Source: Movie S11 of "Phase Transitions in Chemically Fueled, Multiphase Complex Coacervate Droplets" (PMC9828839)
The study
The authors make synthetic, cell-free droplets as models of membraneless organelles. A short peptide binds the polyanions polystyrene sulfonate (pSS) and poly-U (pU) when a carbodiimide fuel activates it; activated peptide hydrolyses back within about a minute. They test how this reaction cycle affects the droplets.

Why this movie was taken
It appears to belong to the tests of how liquid the droplets are at different stages of the cycle. Confocal fluorescence; red is Cy5-labelled pSS. Related samples also carry Cy3-labelled pU (green), but whether pU is present here is unsure. Fuel dose (probably 50 mM) and time since fuel addition are not printed; the clock probably counts from the start of the clip. Single panel, 26 frames, 0 to 50 s, about 2 s apart. Scale bar 3 µm.

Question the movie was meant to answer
How do pSS-containing droplets behave over tens of seconds, including when they touch, and what does this suggest about their liquidity?

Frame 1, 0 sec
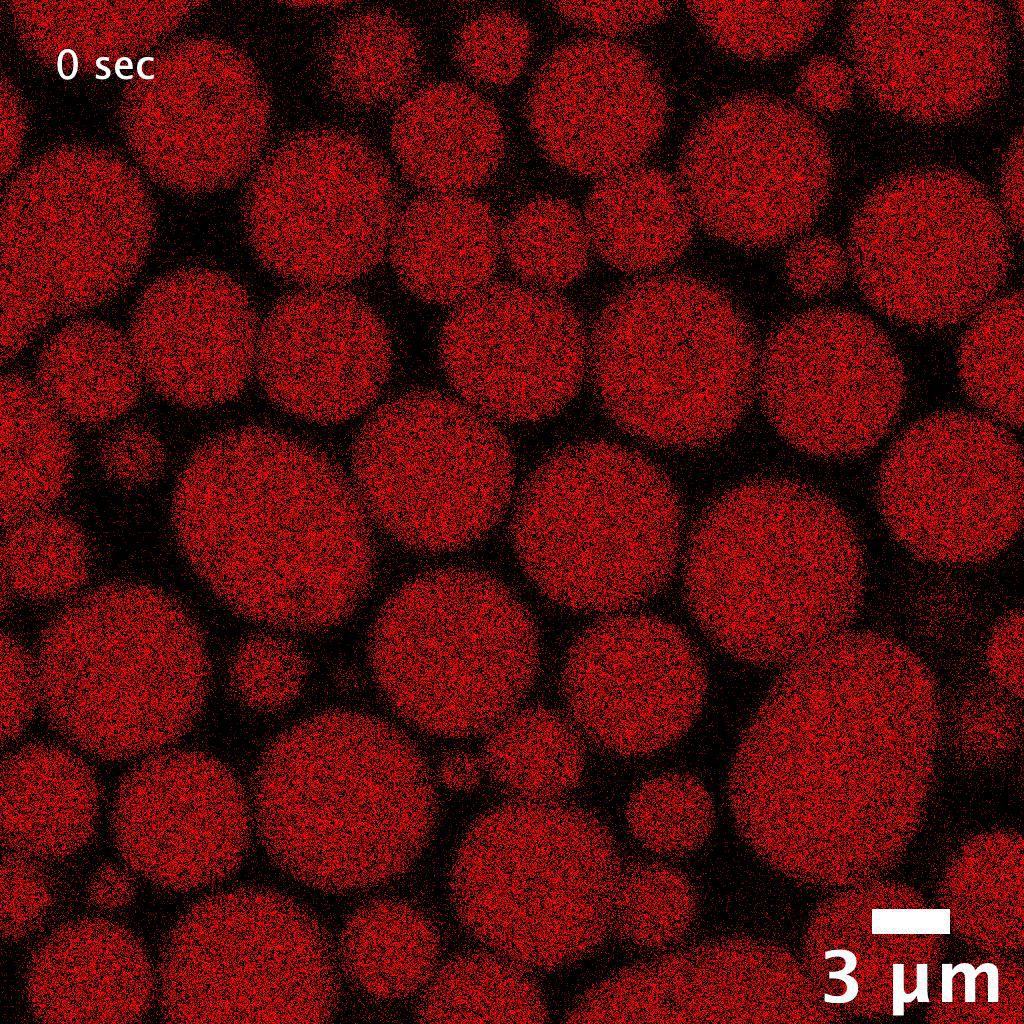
This is a cell-free mimic of membraneless organelles: droplets formed by a short peptide and the polyanion pSS, with no membrane around them. In this family of peptides, carbodiimide fuel masks negatively charged carboxylates as an anhydride, raising the peptide's charge from +1 to +3 (PMC9400878). The now more cationic peptide binds the polyanion, and the pair separates from water as a complex coacervate. Hydrolysis undoes the activation within about a minute, so the bound state lasts only while fuel keeps renewing it. The experiment asks how liquid this phase is: fluid droplets should merge on contact and relax to spheres under surface tension, whereas gel-like ones should stick and keep their shapes.

At the start, pSS is already condensed into crowded droplets, mostly 2 to 8 µm across, with little Cy5 signal between them. Enough activated peptide is therefore presumably present to hold the phase together, though droplets alone do not show how far the fuel has run down. Most outlines are round and Cy5-pSS fills the droplets evenly, without cores and with at most a tiny dark speck in one left-of-centre oval, as expected for a single liquid phase. A few large droplets are oval, perhaps still relaxing after earlier fusions or squeezed by neighbours. Many droplets sit against each other yet remain separate. They may be only close rather than touching, or a thin water film or viscous interior may delay merging; one frame cannot tell. Dimmer small droplets probably lie partly outside the focal plane.

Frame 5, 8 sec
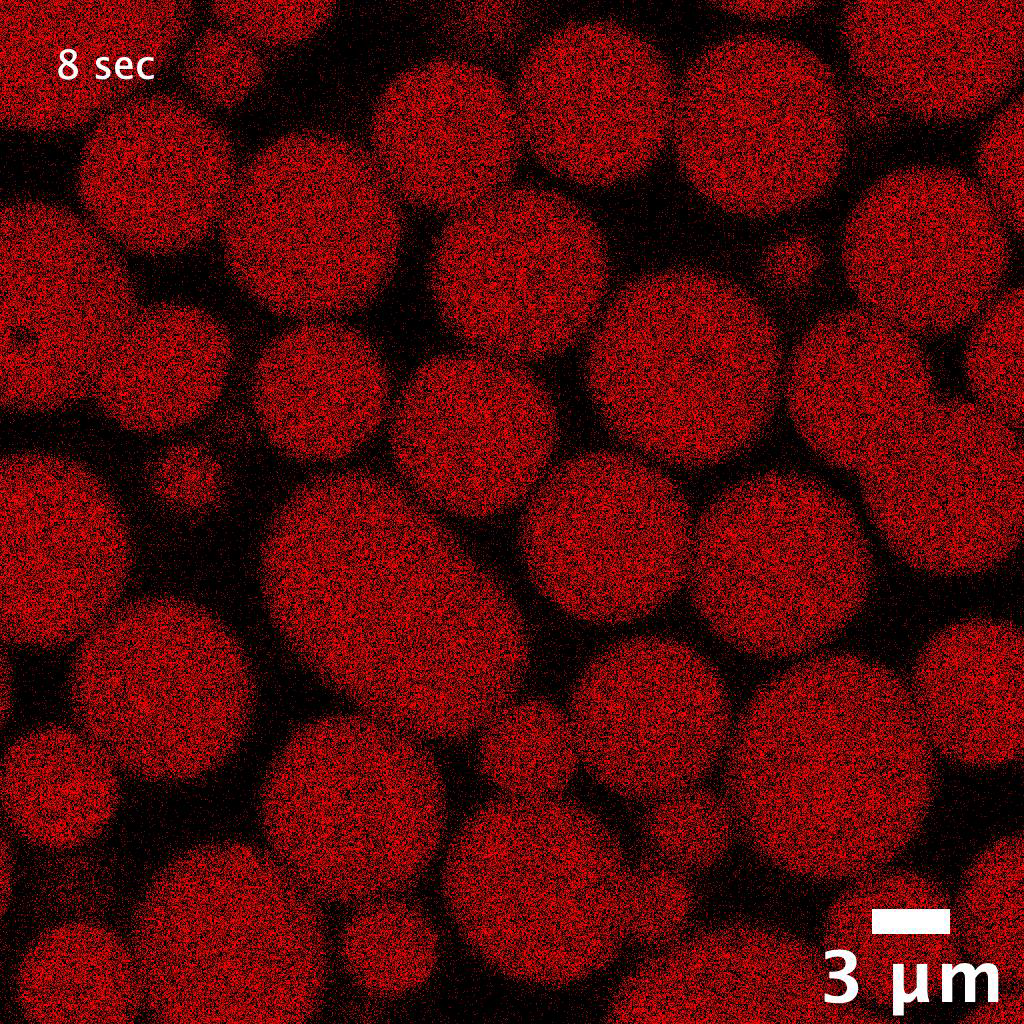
The droplets behave as liquids: on contact they coalesce, and surface tension pulls each merged body toward a sphere within seconds. Several pairs fuse in these 8 s. Near the top, two neighbours are a bulging oval at 2 s and round by 4 s. In the centre, two droplets still separate at 6 s are one smooth, neckless oval at 8 s, while a pair to their right is caught with a broad neck. The large ovals seen at the start have rounded up, which favours recent fusion over squeezing. Relaxing several micrometres this fast implies a ratio of viscosity to surface tension of roughly tenths of a second per micrometre, so peptide–pSS bonds must rearrange readily.

Some close neighbours stay apart, so draining the water film between them is probably the slow step. Droplets become fewer and larger, and those that do not merge keep their diameters to within a few percent, so there is no sign of dissolution. A small dark pocket in a droplet at the left edge, which is itself joining its neighbour by 8 s, may be trapped dilute phase.

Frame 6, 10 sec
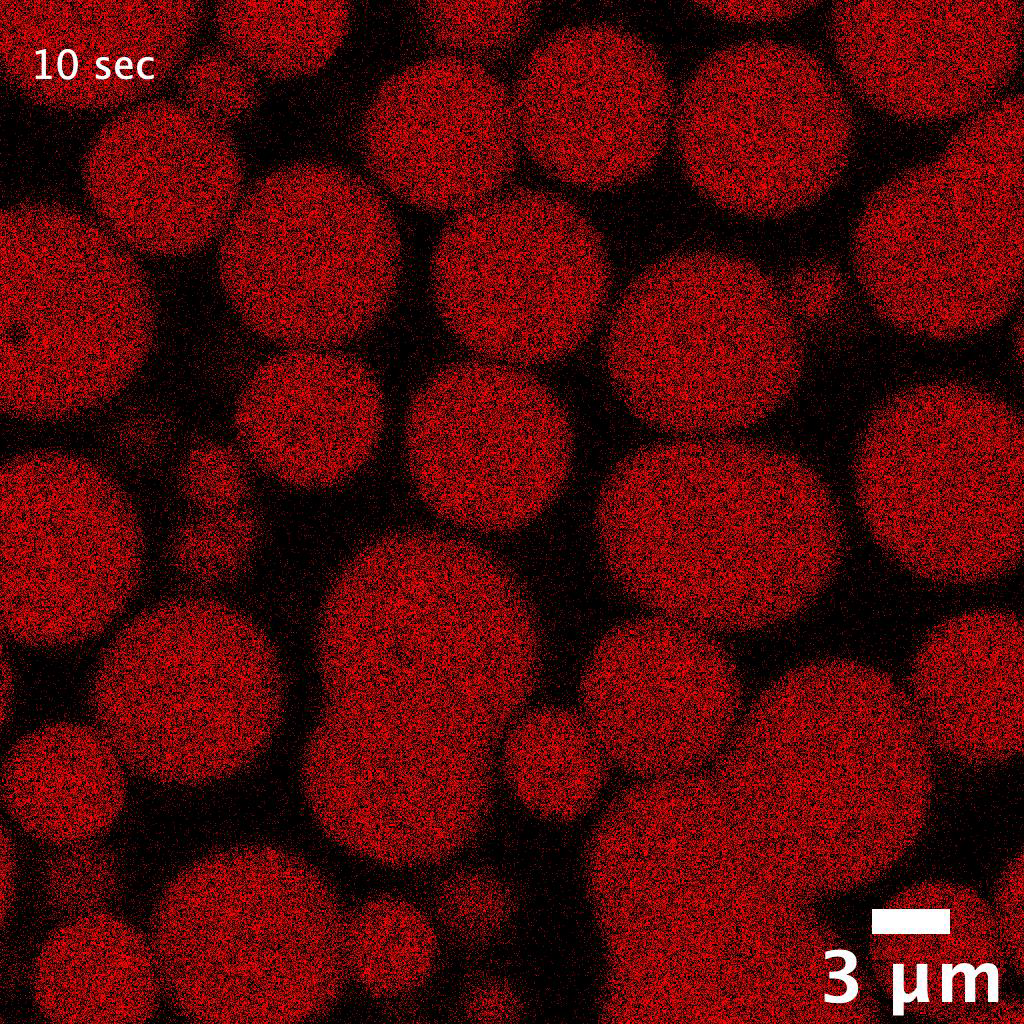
Coalescence now spreads from droplet to droplet: each merger shifts the fused mass and probably stirs the surrounding fluid, pressing new neighbours together. The central oval has already joined the droplet below it, forming a two-lobed body about 13 µm long. To its right, two separate droplets have become one neckless oval, and at lower right three bodies appear joined in a lobed mass. The droplet beside the pocketed one at the left edge, broadly joined to it at 8 s, has been absorbed, while the pocket persists.

The broad-necked pair at the right has become a nearly round droplet about 8 µm wide within 2 s. This supports the earlier estimate of a low ratio of viscosity to surface tension, with mobile peptide–pSS bonds. By contrast, the close trio near the top remains unmerged, consistent with slow drainage of the water film, though contact out of plane is unknown. The lost droplets can mostly be followed into merged bodies, so fusion rather than dissolution explains the falling droplet number; Cy5-pSS stays evenly distributed.

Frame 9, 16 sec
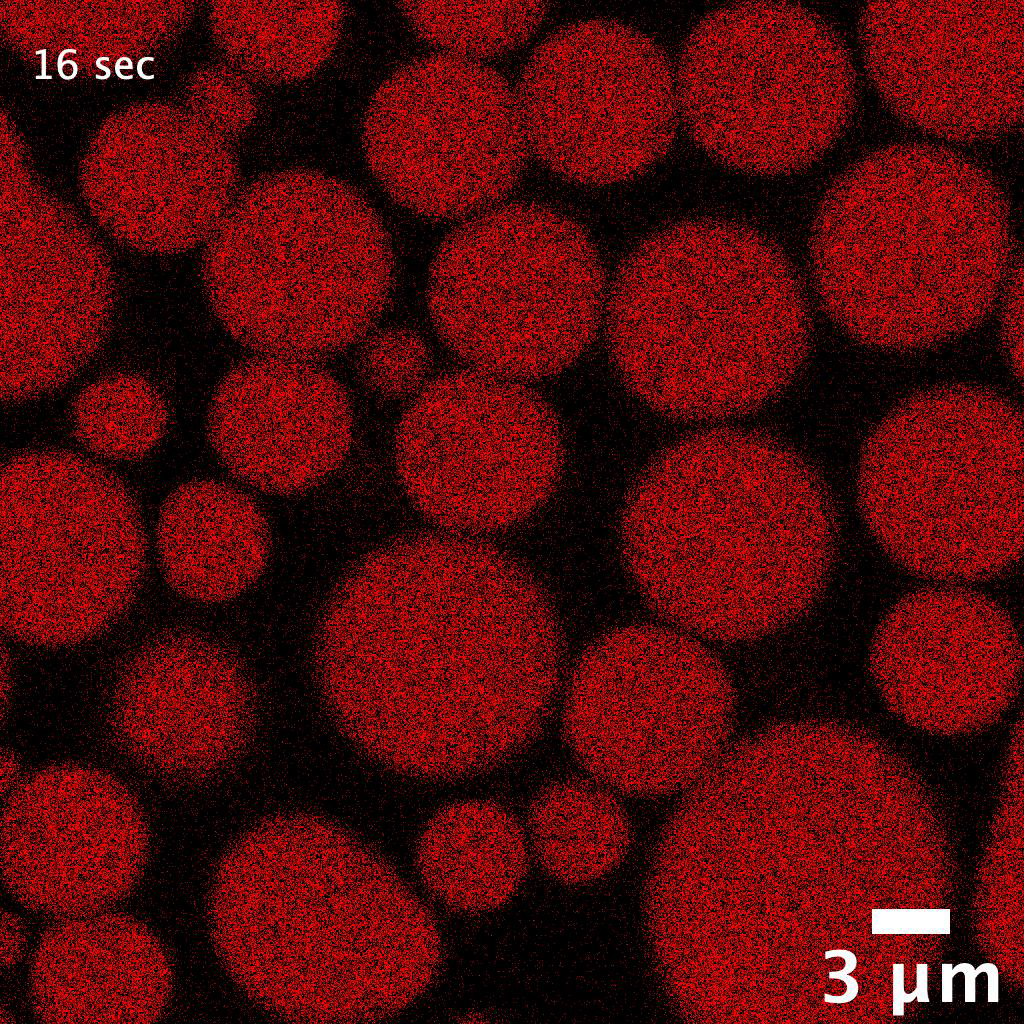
Surface tension is finishing the mergers begun earlier, and the largest bodies take longest. The 13 µm two-lobed body in the centre is almost round by 12 s and about 9.2 µm across, while the lobed mass at lower right loses its necks equally fast but is still oval at 16 s. Slower rounding at larger size is what a viscous liquid predicts, though part of that mass lies out of view and may have gained further partners.

New fusions continue. Two small droplets on the left become one by 14 s. At lower left, a droplet that has sat beside a small neighbour since 10 s forms an egg-shaped body with it between 14 and 16 s, so waiting for contact or film drainage outlasts coalescence itself. The top trio still has not merged.

One droplet at left blurs and shrinks, but its neighbours stay bright, so it probably drifted out of focus rather than dissolved. The pocketed droplet moved toward the field edge, so its pocket's fate is unknown.

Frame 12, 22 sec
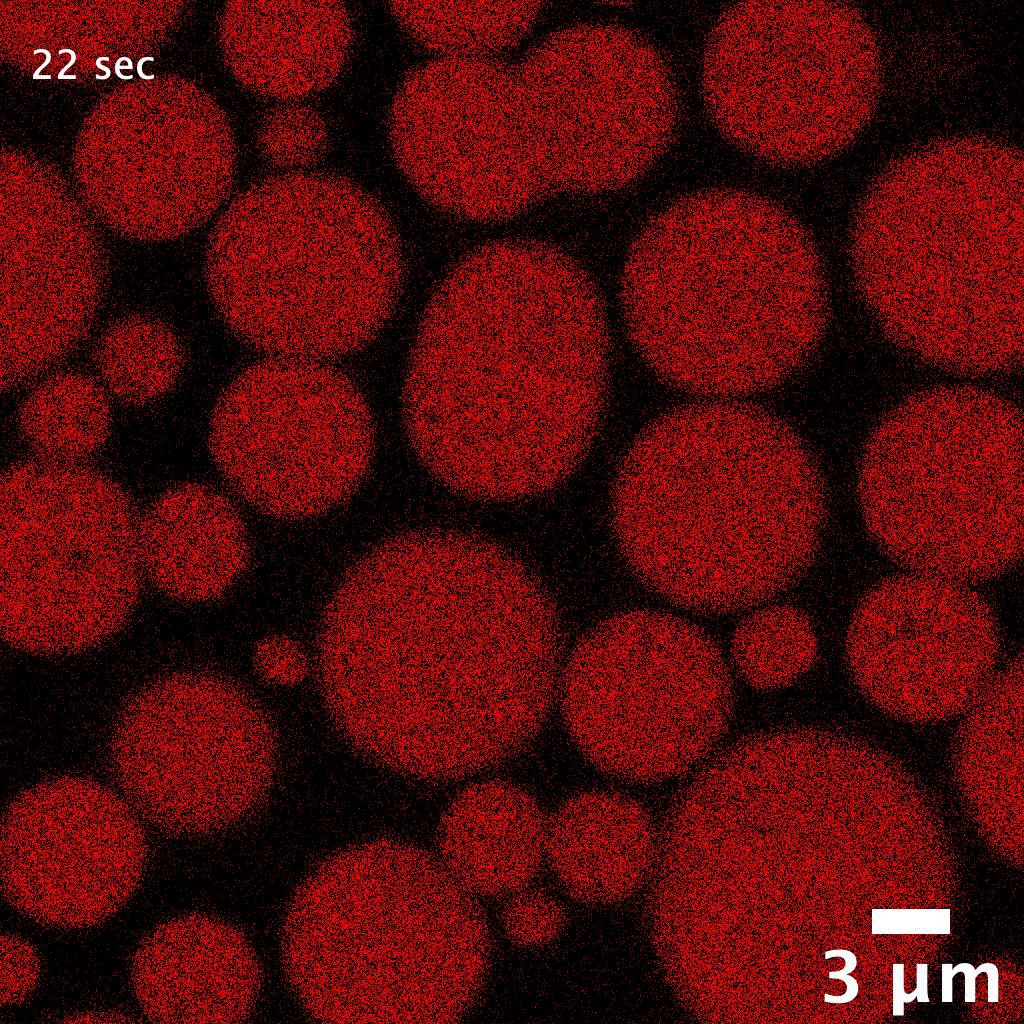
Coalescence is still set by a slow wait followed by a fast merger. The two central droplets sit against each other through 20 s, then by 22 s form a neckless oval about 8 by 10 µm, so at least 4 s of waiting ends in under 2 s of flow. Two of the top trio, apparently apart at 20 s, are now joined by a broad neck. Their long delay therefore did not mean a gelled interior; slow film drainage remains the likeliest cause. A small droplet appears as a bump on a larger neighbour at 18 s and is absorbed by 20 s, while the egg-shaped body at lower left rounds by 18 s.

Some partners are probably out of sight. The lower of the two central droplets widens from 6.3 to 6.9 µm between 16 and 18 s, and the droplet just below the bumped one, left of centre, from 5.5 to about 6.2 µm by 22 s. Both steps are abrupt and lasting, with faint haze between the two droplets at 16 s, so each probably took in a droplet above or below the focal plane.

Several small droplets emerge gradually from blur, probably moving into the focal plane rather than nucleating. The droplet that had blurred at left has sharpened and widened again, supporting defocus over dissolution. Cy5-pSS stays bright and largely even, so peptide–pSS binding still holds the phase together without detectably stiffening it.

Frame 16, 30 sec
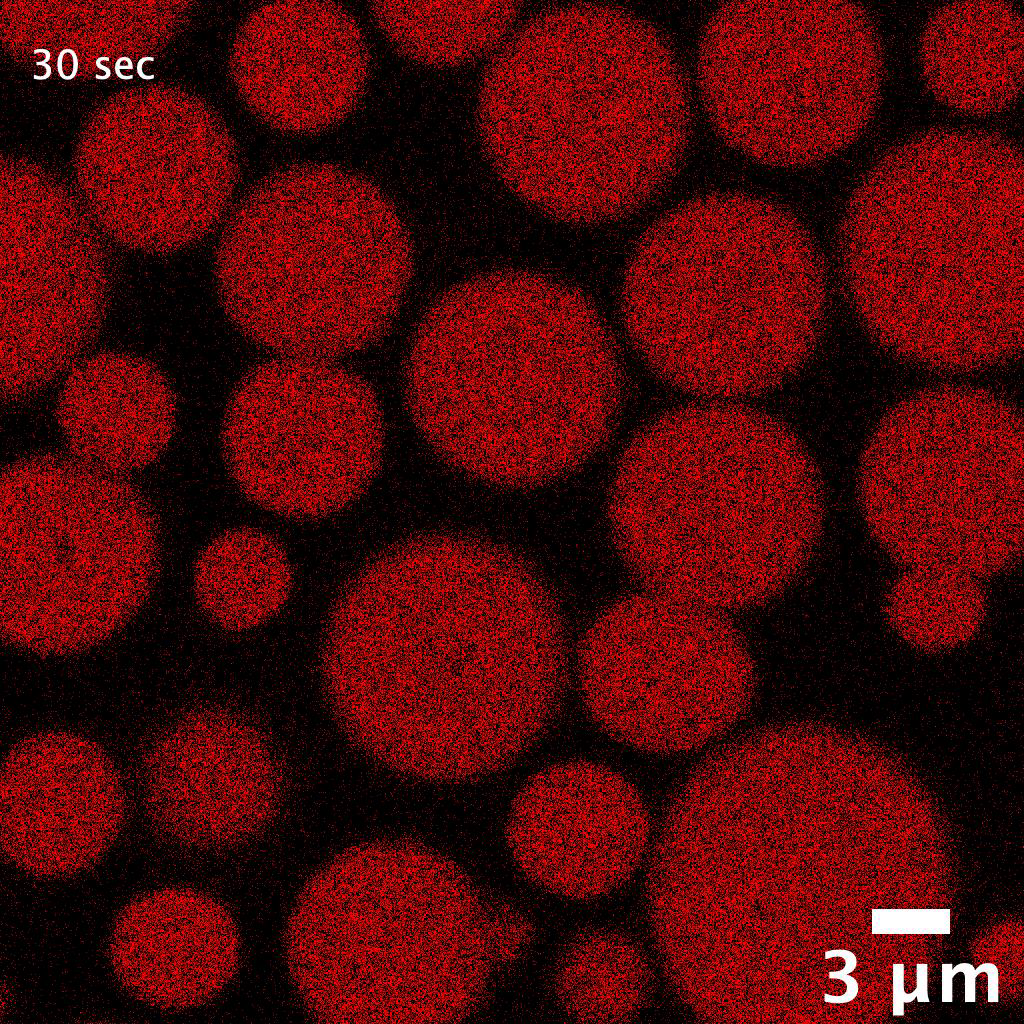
The droplets are still coalescing at 30 s, and surface tension rounds them as fast as before, so activated peptide and pSS still form a mobile liquid. The central oval and the broad-necked pair above it are both round, about 8 µm across, by 24 s. Two small droplets at left form a peanut at 24 s and a sphere by 26 s, while a lower-central pair goes from separate to oval to round between 24 and 28 s.

Mergers may also move their surroundings. At right, a droplet disappears between 24 and 26 s, probably into its edge neighbour, and a small droplet about 3.5 µm wide now sits in the vacated space. It may be a similar droplet carried about 4 µm from beside the central one by displaced water. Alternatively, the central one absorbed its small companion, since it widens slightly by about the right volume, and another droplet came into view.

The large droplet at the left edge probably absorbs its smaller neighbour by 30 s. A small dark spot inside it was already there at 24 s, so this merger did not trap it; it may be dilute phase caught earlier or an early vacuole. Other pairs, including one left of centre, stay pressed together unmerged. Fading at lower left looks like defocus; unmerged central droplets keep their diameters, arguing against dissolution.

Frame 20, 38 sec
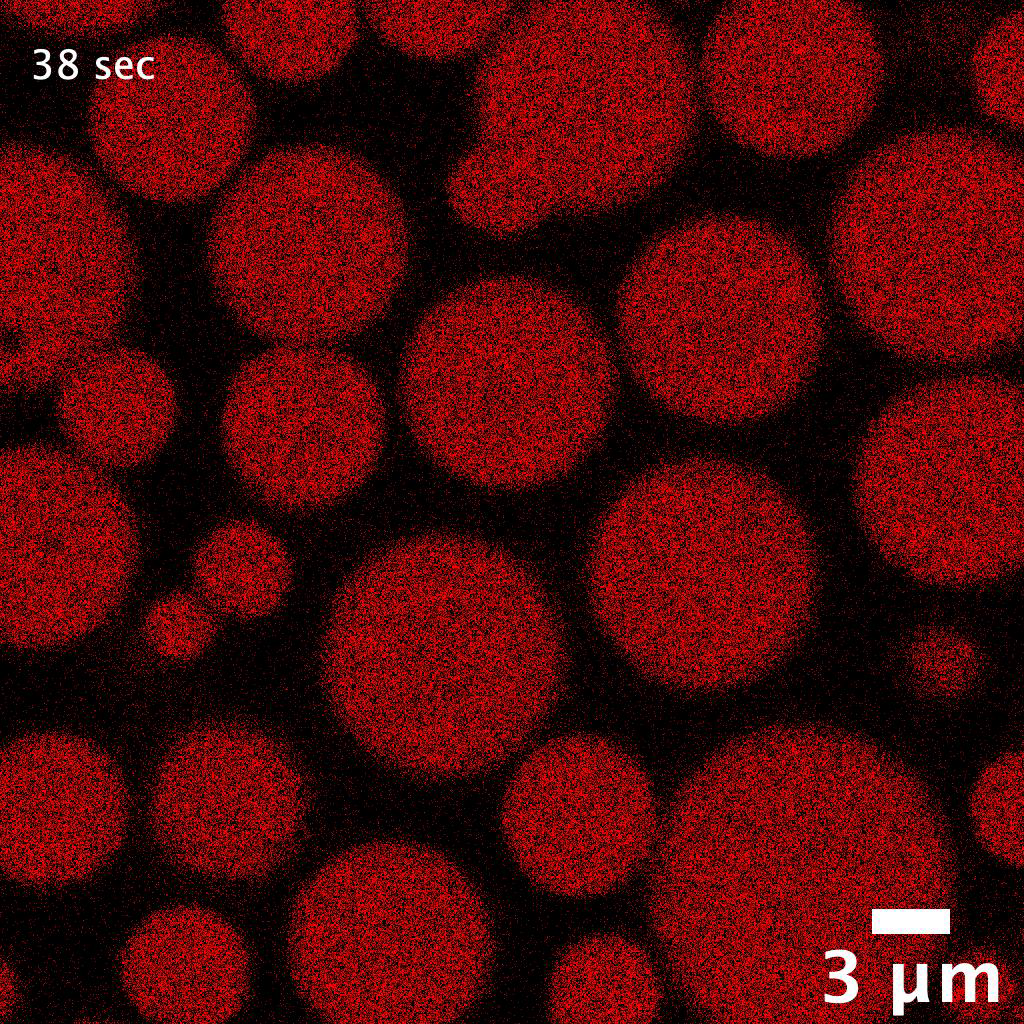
The phase is still liquid at 38 s: droplets fuse after variable waits, and surface tension then rounds them within a few seconds. The squeezed pair right of centre becomes a smooth oval by 32 s and a nearly round body about 9 µm across by 34 s, as quick as earlier mergers of similar size. The blurred bump on a lower-central droplet is absorbed by 34 s, and the small droplet beneath the right-edge one has vanished by 32 s, probably absorbed too. Left of centre, the pressed pair stays separate, again pointing to a slow wait before fusion.

Small droplets sharpen out of blur, probably arriving from another plane; one near the top appears at 32 s and by 38 s joins a large neighbour through a broad neck. The unmerged central droplets keep their diameters and Cy5-pSS brightness, so peptide hydrolysis is not yet visibly shrinking the phase. A dark pocket appears in the upper left-edge droplet as it shifts inward: trapped dilute phase coming into view, or a new vacuole.

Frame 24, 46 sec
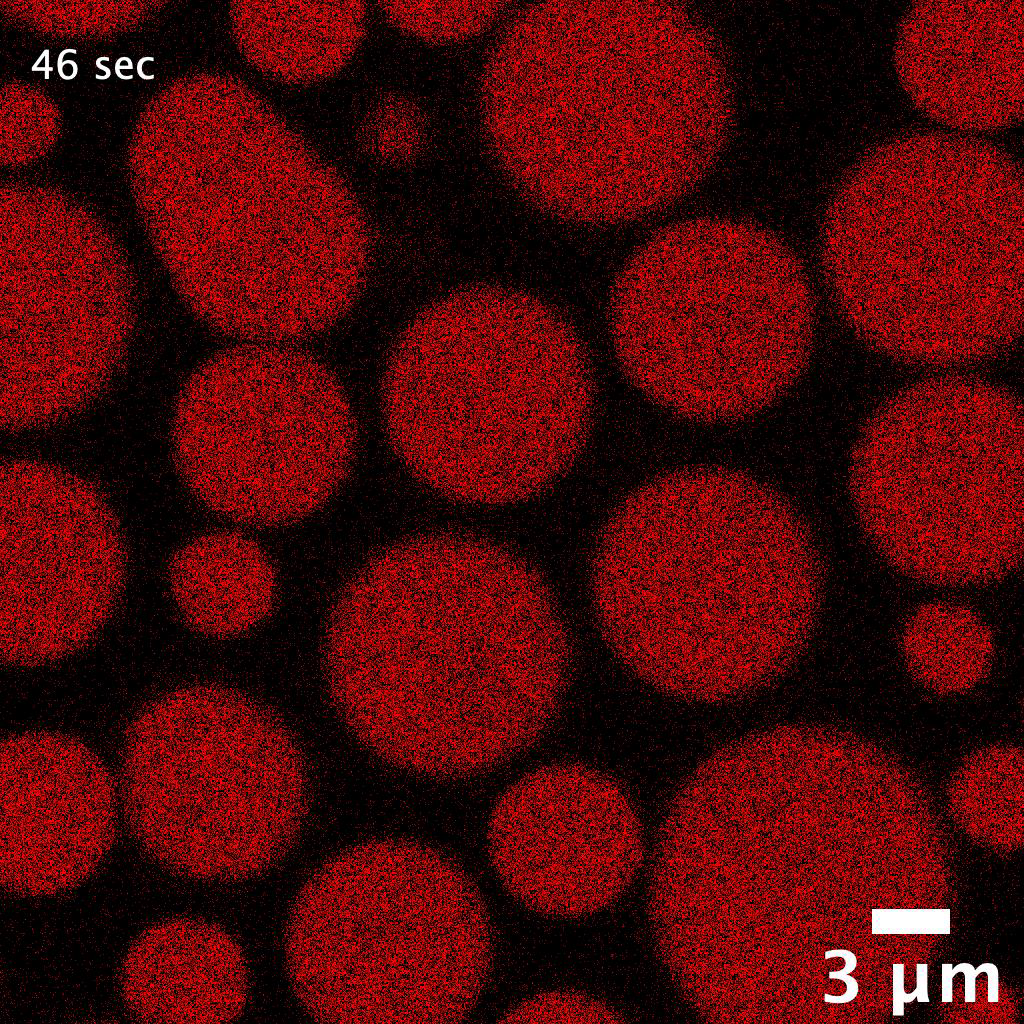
The coacervate remains liquid at 46 s, with peptide–pSS contacts still rearranging fast enough for large droplets to merge within seconds. The bump on the upper droplet is absorbed by 40 s. That droplet then meets its right neighbour at 42 s, is one slight oval by 44 s and is round by 46 s, over 9 µm across. Left of centre, the long-waiting pair is still unmerged at 44 s; its upper member then fuses instead with a neighbour it has only just met, giving a neckless 11 µm oval by 46 s. That droplet's interior was clearly free to flow, so the barrier lay in the contact with its old partner. The lower member widens abruptly from 6.2 to 6.9 µm between 38 and 40 s, probably by taking in a droplet outside the focal plane.

Two small droplets at left form a peanut at 40 s and a 4 µm sphere by 42 s. At lower left, a droplet comes into focus with a small dark pocket, then disappears as its neighbour widens from about 6 to 7 µm, as volume conservation predicts for fusion. The left-edge droplet absorbs a smaller one by 42 s. Its pocket is last clear at 44 s, so it was expelled or left the focal plane. Other unmerged droplets keep their diameters and Cy5-pSS brightness, so net dissolution has not visibly begun.

